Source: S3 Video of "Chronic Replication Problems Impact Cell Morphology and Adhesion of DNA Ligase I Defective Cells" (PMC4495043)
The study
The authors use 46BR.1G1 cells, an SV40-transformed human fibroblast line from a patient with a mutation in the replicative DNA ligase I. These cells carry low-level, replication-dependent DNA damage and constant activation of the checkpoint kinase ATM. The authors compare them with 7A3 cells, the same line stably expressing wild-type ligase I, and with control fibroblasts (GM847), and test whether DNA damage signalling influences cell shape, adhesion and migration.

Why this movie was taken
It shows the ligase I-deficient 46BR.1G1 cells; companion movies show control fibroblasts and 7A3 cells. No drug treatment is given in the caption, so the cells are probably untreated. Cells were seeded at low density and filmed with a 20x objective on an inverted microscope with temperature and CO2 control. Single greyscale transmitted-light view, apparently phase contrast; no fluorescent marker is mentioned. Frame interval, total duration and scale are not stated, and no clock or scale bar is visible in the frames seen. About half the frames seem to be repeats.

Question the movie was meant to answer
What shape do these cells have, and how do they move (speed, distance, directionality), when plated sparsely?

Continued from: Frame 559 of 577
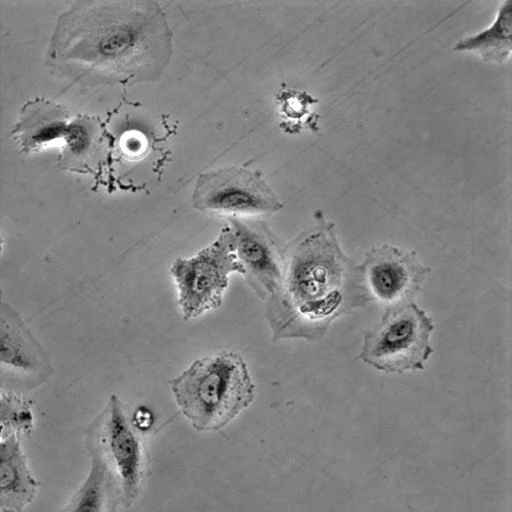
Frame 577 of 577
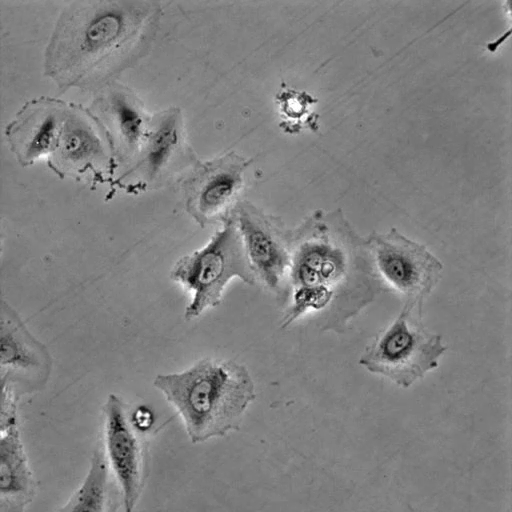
The neighbour completes mitosis, confirming that its rounding was mitotic entry. Its sphere splits into two bright spheres, which quickly become dark-centred bodies with thin lamellae, then flatten and separate more slowly. As the daughters spread, many branched fibres disappear beneath or into their margins; in other cells daughters re-spread along retraction fibres into the mother's footprint [PMC7614879], and that probably happens here. The earlier pair flattens too, each cell now with a clear nucleus.

The upper daughter's progeny meet again: the taut-edged one rotates, loses that edge and shifts by less than a cell length, so their separation was not sustained. The older doublet's upper cell smooths its knobs and spreads a sheet toward them while its opposite side stays ragged. The partner, still binucleate with its smooth vacuole-like body, has not divided again; its lamella widens and the debris bunches up.

The upper-right cell largely leaves view, trailing a thin, dark tail, consistent with rear retraction after a change of direction.

Overall, these cells divide and reshape vigorously but rarely keep one front; linking that to ATM requires the companion movies and an ATM perturbation.

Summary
Each fibroblast balances actin protrusion, integrin adhesion and myosin contraction. Here these processes ran vigorously but seldom settled into one lasting front. The star-shaped cell changed corners almost in place (frames 1–450), then rounded within one frame without retraction fibres and shrank (451–577), so it probably died; a left-margin cell collapsed similarly (527–577). The touching pair moved more than two cell widths by about frame 245, the clearest early travel.

Division interrupted movement repeatedly. Completed divisions are seen near frames 130 (the broad granular cell), 260 (one member of the pair), 360 (left margin), 521 and 526 (both daughters of that pair member), 553 and 562 (two left-hand cells). The pair's other member began to divide, showed two lobes across a cleft (313–314), fused again and re-spread as one cell with two nuclei. The older sisters separated between 439 and 463, then contracted and re-spread repeatedly. Low-level replication damage, presumed from the genotype, is therefore compatible with mitosis and active edges. Its effect on the cytoskeleton cannot be seen here.

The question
The movie answers this partly. Shape is clear: most cells are broad, polygonal, star-shaped or disc-like, often changing form, while spindles are few and usually brief. In the companion movies, isolated outlines are longer and more branched in control fibroblasts (median length-to-width 1.7) than in 7A3 (1.45) or these cells (1.2). These are single fields with few cells, sampled repeatedly, and 7A3 outlines are as compact as these, so shape here cannot be credited to ligase I alone.

Movement is mostly poorly directional. The star-shaped cell's nucleus ended about a third of a cell width from its start after 445 frames, roughly a tenth of the path it covered. The older sisters ended about one to one and a half cell widths from their birthplace after 445 frames. Exceptions matter: the pair's leading cell kept over half of its path as net travel (1–245), and an upper-left cell nearly four fifths (270–439). Absolute speed and distance are unavailable without time and scale, and contacts made the companion tracks too fragmentary for a fair comparison. A role for ATM needs its perturbation.

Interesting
First, the cell whose cytokinesis failed had probably engulfed a debris clump (frames 20–38) and carried a rounded inclusion beside a single nucleus beforehand; afterwards it had two nuclei with nucleoli and a smooth body without them, probably the same vacuole. Asbestos fibres trapped in the furrow can block cytokinesis [PMC5355243], so obstruction rivals replication damage as the cause. Failed cytokinesis is fairly secure; its cause is not, being one failure against seven completed divisions. Labelled histone and membrane, with and without ingested particles, in these and 7A3 cells would test this.

Second, the broad cell and its daughters repeatedly speckled and smoothed, typically every 13–19 frames but irregularly, and the sisters later contracted and re-spread on their own schedules (451–547). The cycles are clear, but a RhoA–Rac oscillator is a guess. RhoA and Rac biosensors, with ROCK or ATM inhibition, could test it.

Third, the sisters born near frame 260 divided within about five frames of each other some 260–265 frames later, whereas those born near 130 had not divided again after about 445 frames. Sisters may inherit similar damage or cell-cycle state; confidence is low with two families. Because SV40 large T antigen normally disables p53, a p53–p21 explanation is less likely. Lineage tracking with PCNA and 53BP1 reporters in both lines would help.

